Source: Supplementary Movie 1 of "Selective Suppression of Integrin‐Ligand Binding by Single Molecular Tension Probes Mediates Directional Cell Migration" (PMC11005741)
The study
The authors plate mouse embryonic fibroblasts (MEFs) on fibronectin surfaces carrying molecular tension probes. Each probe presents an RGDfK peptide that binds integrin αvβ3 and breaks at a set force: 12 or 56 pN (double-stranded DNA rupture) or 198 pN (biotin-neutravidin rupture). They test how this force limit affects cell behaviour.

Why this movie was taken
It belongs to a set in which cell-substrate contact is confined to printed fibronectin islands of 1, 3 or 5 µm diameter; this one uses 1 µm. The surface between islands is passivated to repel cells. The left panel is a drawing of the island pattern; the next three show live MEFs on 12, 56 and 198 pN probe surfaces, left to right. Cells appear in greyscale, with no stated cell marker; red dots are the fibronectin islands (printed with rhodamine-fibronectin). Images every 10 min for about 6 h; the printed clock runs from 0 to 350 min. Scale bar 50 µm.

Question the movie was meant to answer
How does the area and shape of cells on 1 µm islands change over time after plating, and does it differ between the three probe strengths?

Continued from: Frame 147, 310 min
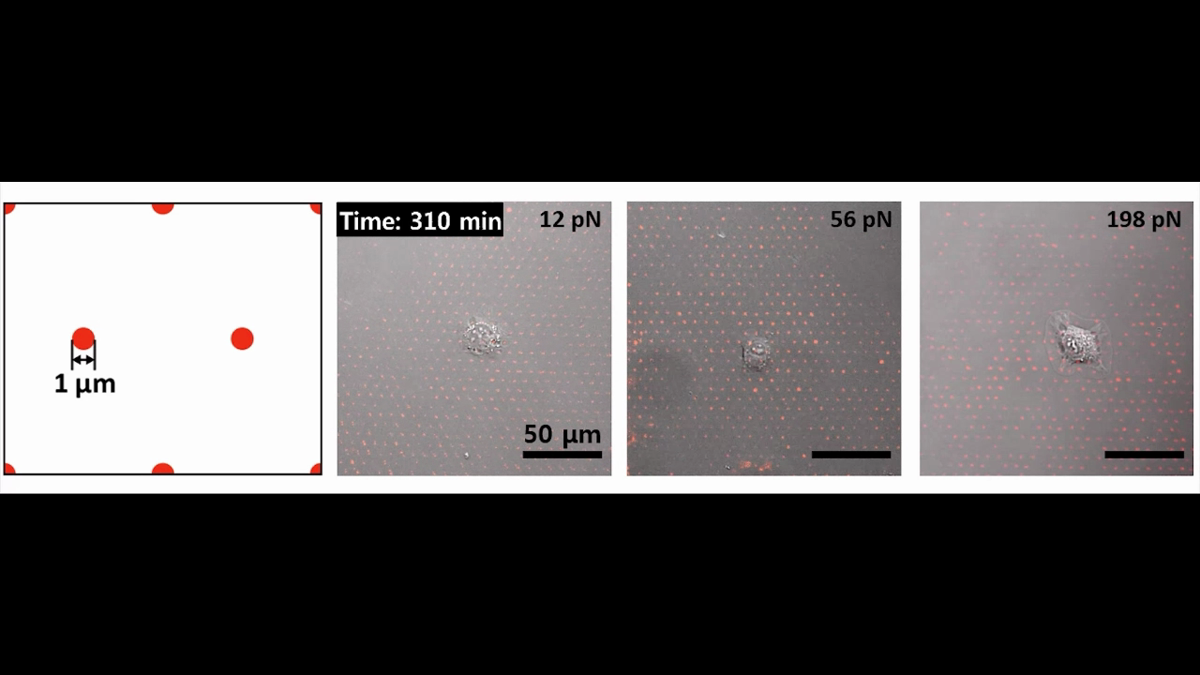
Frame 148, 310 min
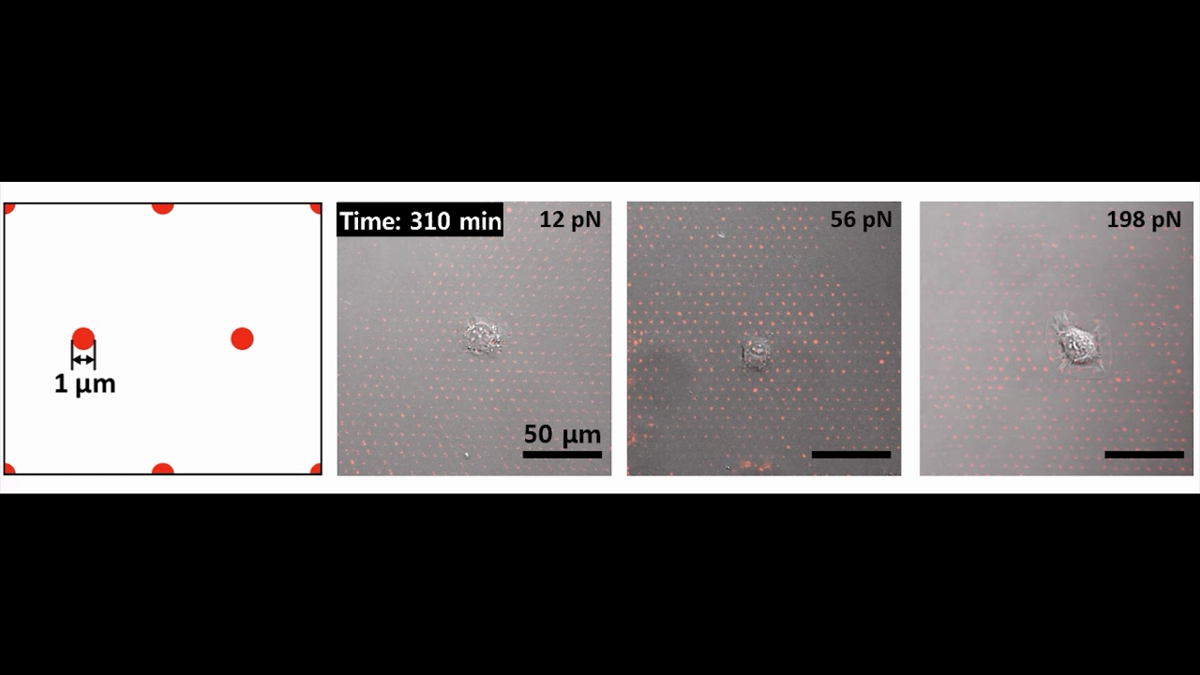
The 198 pN fibroblast is shifting its thin membrane from one side to another while its anchors stay put. Between the ridged upper-left lobe and the upper-right corner, the lamella withdraws into a deeper inward notch, reopening the gap it refilled at 290 min. Along the lower side the opposite happens: a shallow indentation fills and the edge becomes a smooth, continuous arc. Actomyosin is probably clearing membrane off the passivated gap above while actin polymerisation advances it below, so spread area changes little overall. The repeated loss at the same upper site suggests it lacks a stable contact between its flanking corners. The thick body becomes slightly narrower and more rounded, and the arms at its corners stand out as slender, partly branched strands, probably lines along which load reaches the islands.

The clock still reads 310 min and the other two cells are unchanged, because the 198 pN panel again steps a few frames ahead of the clock.

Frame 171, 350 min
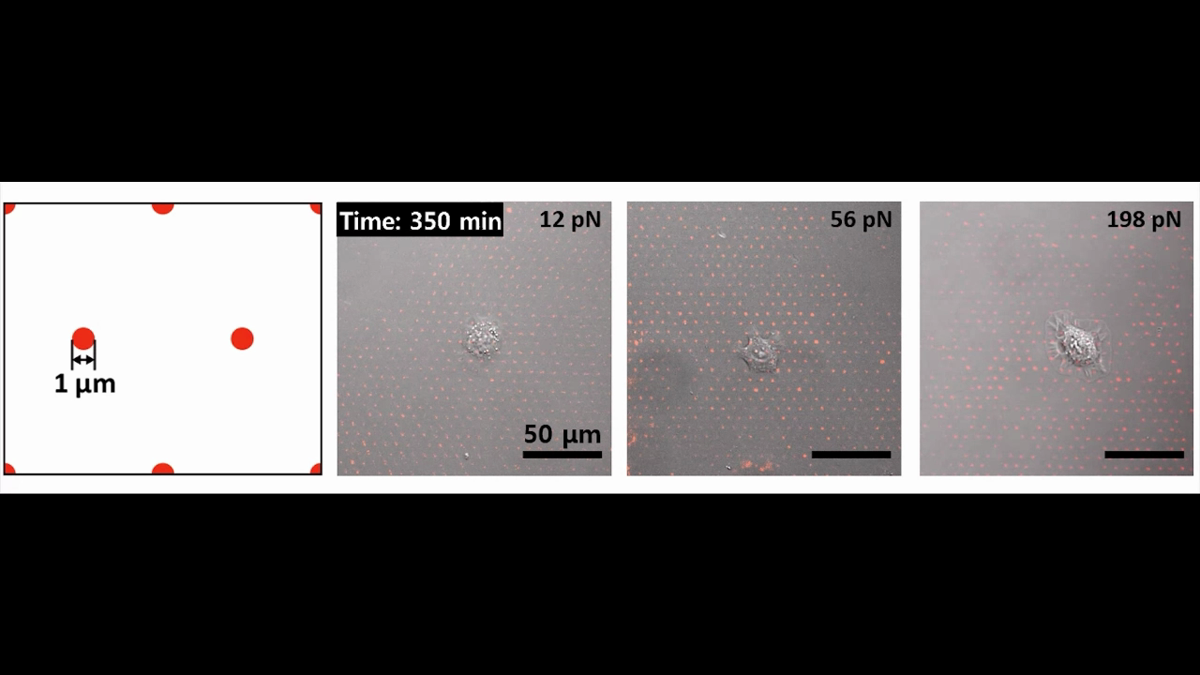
The 56 pN fibroblast spreads again, turning from a small boxy cell into a star anchored at several points. At 320 min its straight left side has already given way to a ragged margin, so that tension was short-lived. From 330 min sharp corners appear, joined by inward-curving edges, and by 350 min the cell is about 25 µm across, up from nearly 20 µm, with thin extensions on its upper side. Its area rises by about a quarter, which only brings it back to what it covered at 180 to 200 min. Actin protrusion probably reached neighbouring islands while cortical actomyosin pulled the unsupported edges inward. Several corners last 10 to 20 min, but earlier anchors here also failed, so the gain may not last.

The 198 pN fibroblast keeps its thick, angular body and lower-right point. Its thin margin refills the upper notch, pushes a few micrometres farther below, then notches again above, with strands fanning from the upper left and left flanks, so the lamella is still remodelling at constant area. The 12 pN fibroblast ends roughly round and granular, slightly smaller than at 280 to 310 min, without lasting corners. The cells thus end with different anchorage, though one cell per surface cannot assign this to probe strength.

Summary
Fibroblasts spread when actin pushes the edge outward and integrin contacts hold it against actomyosin contraction. Here contacts form on 1 µm islands about 7 µm apart, so membrane must bridge roughly 6 µm of passivated surface. The cells start unequally: the 12 and 56 pN cells are round, but the 198 pN cell already has a thin lamella about 40 µm across.

The 198 pN cell loses that sheet to branched strands within the first hour, then refills it between anchored strands from about 80 min. By about 200 min a continuous lamella is back. Its edge then fluctuates locally while the thick body repeatedly contracts and relaxes.

The 56 pN cell cycles between anchoring and release. It holds one straight edge from about 120 to 200 min, loses it and about a third of its area by 210 min, stays small while its corners shift, and becomes a star at 330–350 min.

The 12 pN cell probes with fine spikes, flattens from about 110–160 min, and stays roughly round. Forces and adhesions are inferred, not seen.

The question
The movie answers this partly. All areas below are approximate outlines, and the 198 pN panel runs up to about 10 min ahead of the clock. The 12 pN cell grows slowly from 270 to 510 µm² and ends near 450, round throughout (0, 210, 350 min). The 56 pN cell starts at 190, peaks near 500, falls to about 320 and returns to 480, with changing corners (0, 180, 210, 350 min). The 198 pN cell starts at 1200, shrinks to about 650 and recovers to about 1500, with an angular body in a broad sheet (0, 60, 230–350 min). Shape and area differ, and the 198 pN cell is always largest. But it was largest from the first image, so one cell per surface cannot separate probe strength from cell size or landing time. Nor does a 12 pN limit always forbid anchoring: in the companion movie, a 12 pN cell on 3 µm islands grows long arms.

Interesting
The 198 pN cell's body reshapes while its outer margin largely holds (220–300 min). Central contraction may be partly uncoupled from edge anchorage. I am fairly sure of the observation, less of the cause. Imaging F-actin, myosin and paxillin during brief blebbistatin treatment would test it.

The 56 pN cell keeps a taut edge for about 80 min, then loses it within 10 min (200–210 min). Ruptured probes could leave too few ligands, or adhesions could disassemble normally. I am confident of the loss, unsure of the mechanism. Imaging probe rupture and paxillin together at shorter intervals would show which comes first.

The 12 pN cell flattens without lasting corners (110–220 min). Other fibroblasts stay spherical on 12 pN RGD tethers (PMC9719539), so this needs explaining. It may spread through many weak, short-lived contacts, or unprobed or secreted fibronectin may support it through integrin α5β1. Confidence is moderate for flattening, low for either explanation. Blocking α5β1, carrying the probes on islands without fibronectin, and measuring cell height in many cells would separate these.

